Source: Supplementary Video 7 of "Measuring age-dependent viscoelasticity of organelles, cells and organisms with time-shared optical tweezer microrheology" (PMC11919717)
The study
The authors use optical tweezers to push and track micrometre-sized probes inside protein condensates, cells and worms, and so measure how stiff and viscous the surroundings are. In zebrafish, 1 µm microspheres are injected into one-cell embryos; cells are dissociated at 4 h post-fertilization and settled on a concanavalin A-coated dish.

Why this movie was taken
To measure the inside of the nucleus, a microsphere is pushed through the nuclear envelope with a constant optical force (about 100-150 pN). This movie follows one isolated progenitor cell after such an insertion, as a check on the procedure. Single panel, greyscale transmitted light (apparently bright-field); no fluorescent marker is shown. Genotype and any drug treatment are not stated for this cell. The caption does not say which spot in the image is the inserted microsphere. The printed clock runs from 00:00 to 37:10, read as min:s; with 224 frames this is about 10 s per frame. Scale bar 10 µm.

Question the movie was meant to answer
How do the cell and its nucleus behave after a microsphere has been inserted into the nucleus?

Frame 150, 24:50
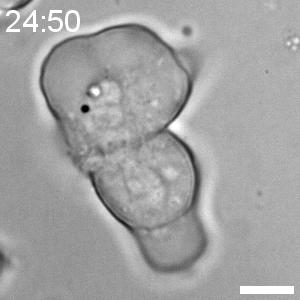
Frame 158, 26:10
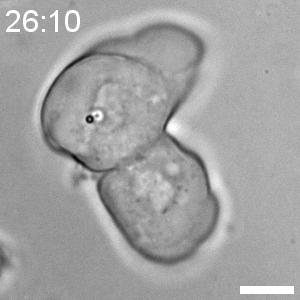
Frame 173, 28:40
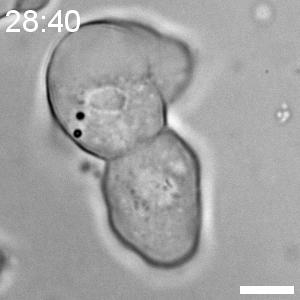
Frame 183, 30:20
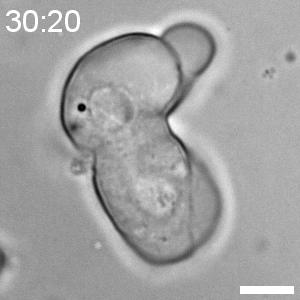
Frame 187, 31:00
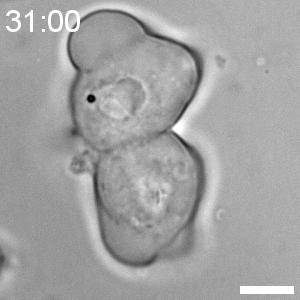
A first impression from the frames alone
A bead that probably began inside the nucleus ends up outside the new one, yet stays beside it. Seen: at 00:00-03:10 one bead lies within the outline of the mother nucleus. After division both presumed beads border the forming pale nucleus. One overlies it at 26:20-26:50, and both are clear of it by 27:10. From 28:40 to 37:10 one sharp bead stays about 1-3 µm from the same flank of the envelope, while large blebs reshape the daughter and shift the nucleus by several µm. Established: open mitosis releases nuclear contents, and chromatin cross-linking can exclude large objects from the new nucleus. Inference: exclusion would limit how long a nuclear probe stays nuclear. Lasting proximity to one flank through strong flow suggests a link, such as perinuclear ER, the centrosome, or remnant envelope membrane on the bead, rather than free drift. The beads' paths cross at about 25:40 and again at 27:00-27:10, so which bead was inserted is uncertain.

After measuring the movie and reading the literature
Bead placed in nucleus ends up outside it
In the one dividing cell filmed, a plastic bead that lay over the mother nucleus probably sits just outside one daughter's new nucleus and moves along with it, as much of the surrounding inner cytoplasm also does.

The tests that would settle this cannot be run here: there is no z-stack, envelope marker, second divided cell with a bead, or trap pull. Everything below is one cell, one division and two beads.

At the start one bead lies over the nuclear outline and another at the cell edge. The outline fades around 04:00-04:10, as expected for open mitosis, and both beads later enter the upper daughter.

The first reader's observation holds. In 20 of 20 edge-marked frames over the last eight minutes, one sharp bead lies 1.1-2.6 µm horizontally from the left edge of the rebuilt nucleus. The other overlies the nucleus briefly around 26:10-26:50, then leaves and ends blurred at the cell margin. Interpolated distances do peak at 7.2-7.3 µm near frames 181-182, where no centre was annotated. At frames 136-142 the retained bead is on or very near the forming nucleus, so when it became excluded is unknown.

Which bead was the nuclear one? At about 25:40 focus contrast separates them. At 27:00-27:10 step lengths do not discriminate, but contrast favours the originally nuclear bead being the one that stays. This is likely, not proven. Neither bead is inside the late nuclear outline.

Is a link needed? The evidence is split. The bead follows the nucleus with a median mismatch of 1.94 px per step. Right and lower perinuclear cytoplasm does about as well (1.4-2.8 px), but patches nearest the bead (3.2-3.6 px) and facing the blebs (3.4-5.1 px) do worse. Over minutes the bead's distance is steadier than that of one small granule (SD 0.43 against 1.19 µm), a weak control of different size. A tether is neither shown nor excluded.

The control movie divides with no comparable bead seen in its nucleus. In Supplementary Fig. 25f a bead spot still overlies Hoechst in later panels, consistent with division, not time, ending the nuclear stay.

The paper uses the movie to show that mitosis succeeds. Its Fig. 25d shows both beads beside the nucleus without comment in the legend. The nearest known result is exclusion of large assemblies by Ki-67-dependent clustering; nuclear plasmid DNA can also be put out, and bare beads gain no nuclear membrane. What remains is one instance of a known rule, with a practical caution: an inserted probe may not remain nuclear after division.

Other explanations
1. Physical link to the nucleus (ER, centrosome, envelope remnant). For: distance about 3 times steadier than one granule's, and less step mismatch than the patches nearest the bead or facing the blebs. Against: co-movement no better than right and lower perinuclear cytoplasm; the granule differs in size and perhaps height; a 1 µm bead caught in the cytoplasmic mesh would also move less. About 25%.
2. Beads swapped at frames 163-164, so the retained bead began at the cell edge. For: total step lengths nearly equal, 7.6 and 7.7 µm. Against: the retained bead keeps its solid-dark contrast. About 20%. Either way no bead is seen inside the late nuclear outline.
3. The bead was above or below the mother nucleus, never inside. For: 2D image. Against: the caption says a bead was inserted, and this is the only bead over the nucleus. About 10%.
4. Bead still in the nucleus at the end. Against: horizontal gap of 1.1-2.6 µm from the marked edge. Under 5%.
5. Laser trap still holding the bead. Against: it roams 22 by 26 px in the lab frame, with the nucleus. Under 5% for the late period. The 6 µm jump of the edge bead at frame 25 could be trap, motor or a hidden time gap; cannot tell.

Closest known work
Nearest: PMC8786303 (opened by keyword), a review stating that Ki-67-dependent chromosome clustering at mitotic exit keeps mature ribosomes and big assembled components out of the resealed nucleus. Same: exclusion of large objects. Differs: ribosomes, not a 1 µm bead. It cites Cuylen-Haering 2020 (PMC7666080), not opened.
PMC10559310 (opened by keyword): transfected DNA that reached the nucleus is excluded in early mitosis or interphase and kept in a cytoplasmic membrane container. Differs: DNA, human cells, membrane-wrapped.
PMC6560220 (opened by keyword): DNA-coated and bare beads in mouse egg cytoplasm; bare beads gain no nuclear membrane, and beads distribute randomly at division. Differs: beads started in the cytoplasm.
Left as new: one inert bead, apparently from inside a zebrafish nucleus, ending outside the daughter nucleus.
PMC9576876, PMC8129912 and PMC3501164: only titles and openings seen.

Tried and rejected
Automatic two-bead tracking followed the central bead but lost the second to a bright spot in the other daughter, so the second was placed by hand. Nuclear centres were placed by hand and interpolated; before about frame 178 they are rough and distances there should not be relied on. The lower daughter's vacuole was viewed as a co-movement control but not measured. I found no paper on intranuclear beads followed through mitosis in 10 title-and-abstract searches, which is weak evidence of absence.

